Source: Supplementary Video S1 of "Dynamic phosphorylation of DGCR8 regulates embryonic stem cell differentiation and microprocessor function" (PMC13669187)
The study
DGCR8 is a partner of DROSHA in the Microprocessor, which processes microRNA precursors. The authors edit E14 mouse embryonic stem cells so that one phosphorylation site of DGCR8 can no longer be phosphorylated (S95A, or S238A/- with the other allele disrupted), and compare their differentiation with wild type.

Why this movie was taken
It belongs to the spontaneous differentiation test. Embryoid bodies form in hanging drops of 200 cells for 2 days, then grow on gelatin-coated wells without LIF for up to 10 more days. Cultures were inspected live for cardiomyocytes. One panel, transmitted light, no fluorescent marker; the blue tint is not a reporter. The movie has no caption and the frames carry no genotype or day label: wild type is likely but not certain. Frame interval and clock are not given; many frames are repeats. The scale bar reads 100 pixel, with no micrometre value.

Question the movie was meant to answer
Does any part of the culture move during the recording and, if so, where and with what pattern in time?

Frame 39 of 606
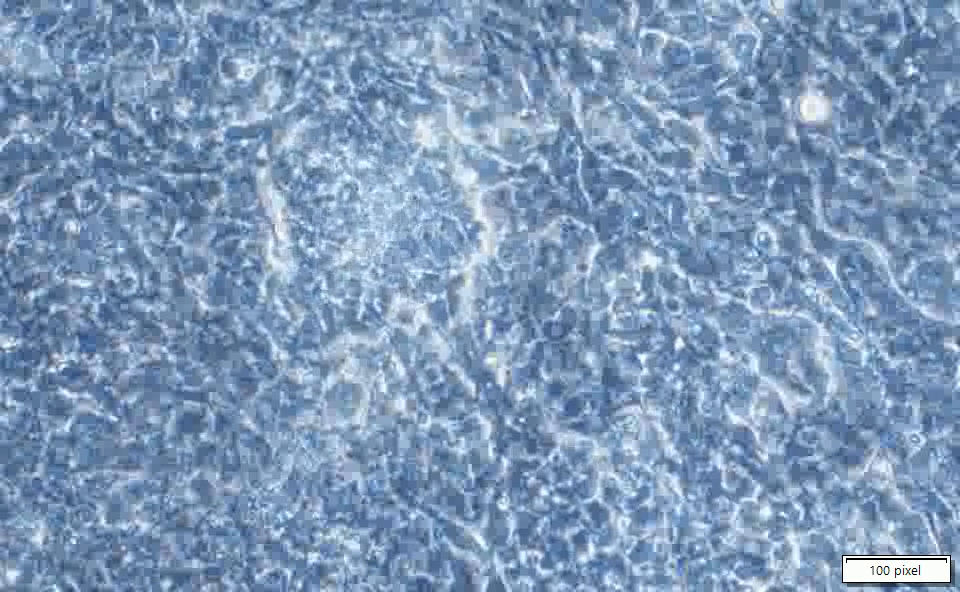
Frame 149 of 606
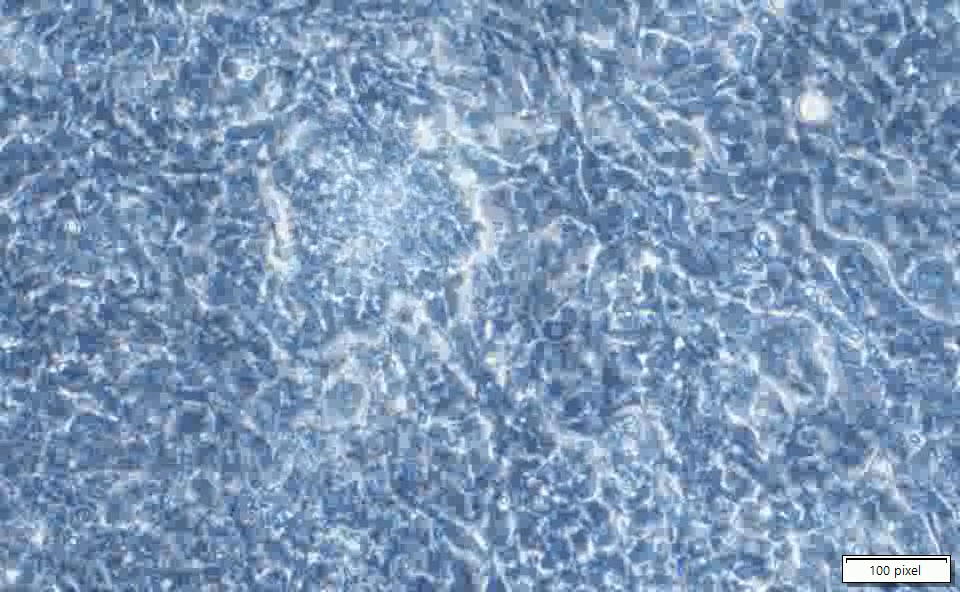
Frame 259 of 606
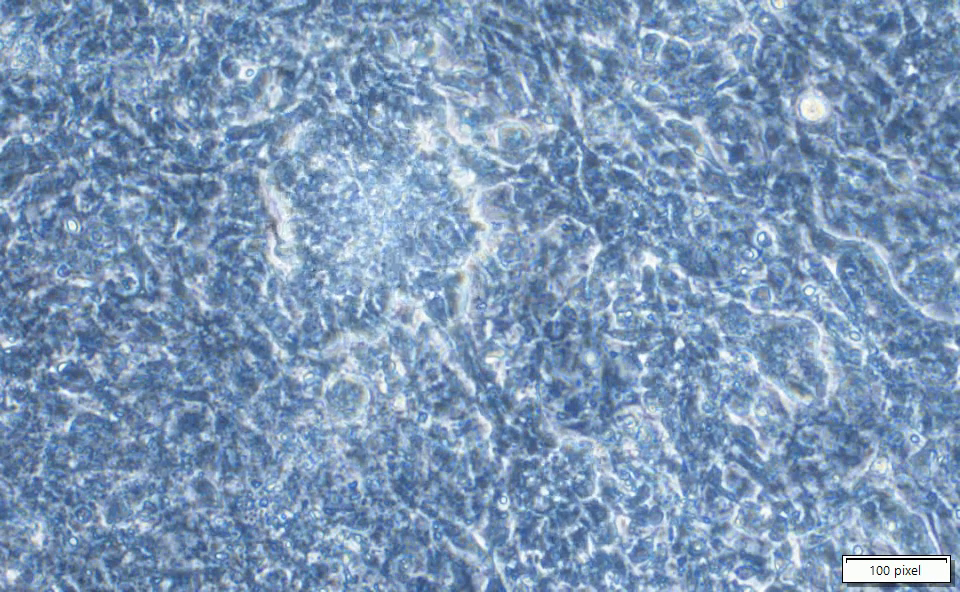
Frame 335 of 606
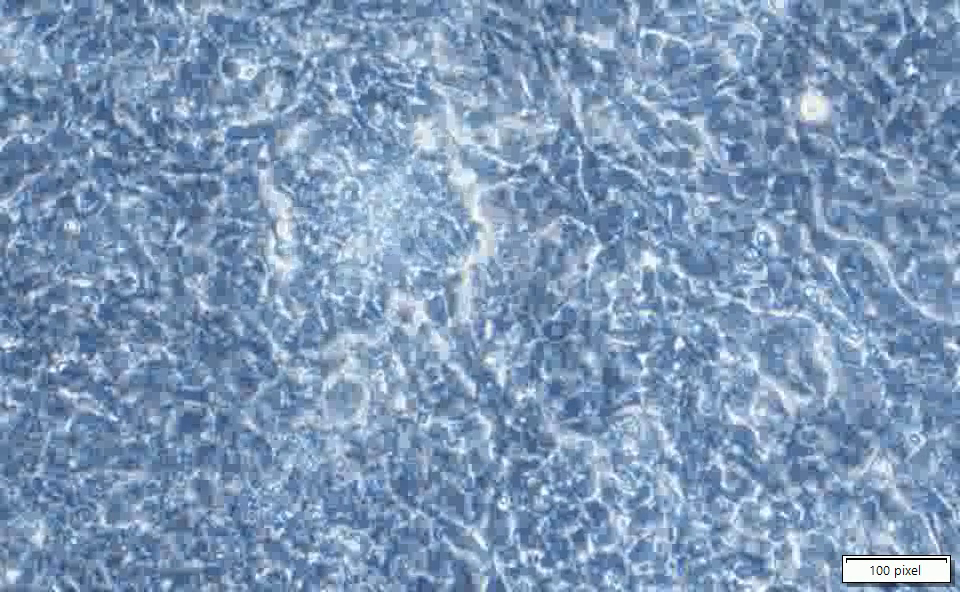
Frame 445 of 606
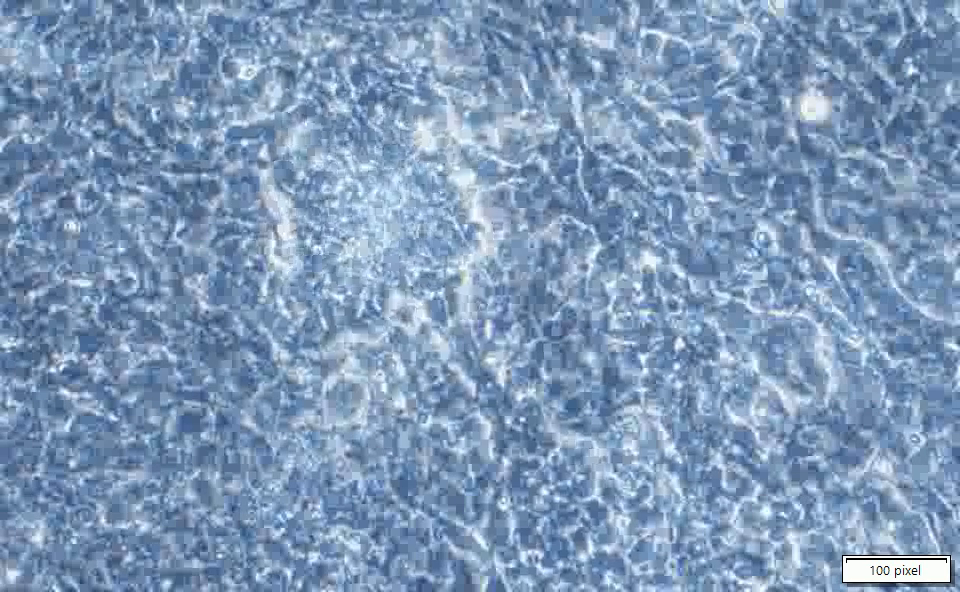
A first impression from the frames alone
Order of firing does not follow distance from the mound. The notes record that the cobbled cluster, about one mound-width away, contracts almost together with the mound. The ridge-like groups on the same flank start one to two frames later, and the nearest of them has barely begun at frame 257, when mound and cluster are at about four fifths of full shortening. If the impulse simply spread outward from the mound, distance alone would not give this order. Possible explanations (inference): a pacemaker outside the mound, such as in or near the cluster or between the foci; a fast cardiomyocyte track to the cluster and a slow, sparsely coupled path to the ridges; or slower force development in the ridges. The pacemaker therefore should not be assumed to lie in the largest beating patch.

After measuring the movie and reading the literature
A near heart-cell patch beats after a farther one
In one culture of beating heart cells made from mouse stem cells, a patch farther from the main beating mound contracts almost together with it, while nearer strands contract slightly later in all 15 beats measured; why is not known.

A muscle bridge that I first took as the explanation did not pass its decisive test, so only the order of contraction stands.

The movie shows an outgrowth of differentiating mouse embryonic stem cells, probably wild type, since the paper reports beating there but in neither mutant. A large mound, a cobbled cluster to its lower right and several ridge-like strands on its right contract together about every 37 file frames. The first reader saw that the order does not follow distance from the mound. I measured this by optical flow in the 15 complete beats. The cluster, about 360 pixels from the mound centre, lags by 0.2 file frame; the nearest ridge, about 235 pixels away, by 1.1; the farthest ridge by 1.6. The cluster was ahead of every ridge region in 15 of 15 beats.

Compression makes weak motion look late, so I compared ridges with passive tissue moving equally little. That lags 0.25-0.4 frame, ridges 1.15-1.3; about 0.9 frame is real, while the cluster's own lag is not separable from zero. Key frames agree. Ridge A moves away from the mound and shares its image rows, against dragging and camera readout. Against the finding, local shortening at ridge A itself is noisy (late in 11 of 15 beats).

The cause is untested. A diagonal band between mound and cluster loses area in every held-out beat, which suggested a fast muscle track. It is, however, stretched along its length and narrows across it, as a passive tether would. The same test does find lengthwise shortening in a strand among the ridges. Neither a track to the cluster nor one to the ridges was demonstrated.

Unequal conduction routes remain most likely, about one in two: ridges start late but rise normally. A longer contraction latency is open, because contraction order need not follow excitation in human cell sheets. A pacemaker outside the mound is open too: the mound slightly leads on average, within the measurement bias. The advice not to assume the pacemaker in the largest patch is fair, but nothing here places it elsewhere.

Passages of the source paper use the movie only to show beating; its supplement shows none, and Figure 4 could not be viewed. Branching conducting pathways in mixed cultures are known, as are delays set by intervening fibroblasts. What is left is one new example, in one field, without clock, scale or electrical recording.

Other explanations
1. Same activation time, longer excitation-to-contraction latency in ridges: about 25%. For: contraction order need not follow electrical order in human iPS sheets (PMC7511828). Slower force development alone is disfavoured by equal rise times, though 2-frame sampling limits that test.
2. Pacemaker outside the mound (in the cluster or between the foci): about 20%. For: near-simultaneity. Against: the mound reaches 20% before the cluster in 15/15 beats and 50% in 15/15 (0.31 and 0.19 frame), and leads in key frame 331 (0.25 against 0.12); but this is inside the bias, and in the rise frame the cluster's fraction was equal or higher in some beats (3/15 by displacement; 5/16 by shortening). Not excluded.
3. Codec, dragging or rolling shutter as whole cause of ridge lag: under 5%; codec bias takes 0.25-0.4 frame.
4. For the band only: passive tether, now the leading reading, about 75%, because it is stretched lengthwise; its mound-like timing is then expected.

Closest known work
Nearest: PMC6438583 (opened in passages): neonatal rat cardiomyocytes with many fibroblasts form branching conducting pathways with complex wave propagation. Same: order set by routes rather than distance is expected. Differs: paced, calcium-mapped, stained.
PMC7511828 (opened): motion order can differ from electrical order; human iPS sheets.
PMC3123623 (opened): delay set by number of intervening fibroblasts, not length (direct <0.1 ms; two fibroblasts 11 ms).
PMC4585316 (opened): mouse ES cardiomyocyte strands conduct slowly and unevenly (5.5 against 34.9 cm/s); patterned, paced.
PMC8886216 (opened): video regions with 100-160 ms delays.
PMC8633008 (opened): motion of beating areas in mouse embryoid bodies; no order in the passages read.
Left as new: only that contraction order violates distance in one unpatterned mouse embryoid body outgrowth.

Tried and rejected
Muscle bridge from mound to cluster: net area shortening in 15/15 held-out beats and 16/16 on re-test, and larger than in 200 control lines (689 px at most), but those lines excluded the mound's rim. Of 27 radial lines around the mound, the 60-degree line towards the cluster had the largest shortening area (0.39/0.34; next 0.25/0.29), yet others shortened as strongly (20 degrees: 17.6/16.2). It shortens across, not along, its axis. Rejected as shown; its lower end also gave nothing in small windows. Its timing exceeds the ridges' in 15-16/16 beats, but also the cluster's in 11/16, so it does not sort the rivals.
Path order mound-cluster-ridges: site (665,370) precedes (700,320) and (790,350) (0.91, 1.42, 1.59), but ridge A is as early by displacement, and the lines cluster-to-(665,370) and cluster-to-D show no lengthwise shortening. Not established.
Origin inside the mound: no marked lag gradient. Conduction speed: not computed, no clock or micrometre scale. PMC4710702 opened, nothing relevant.

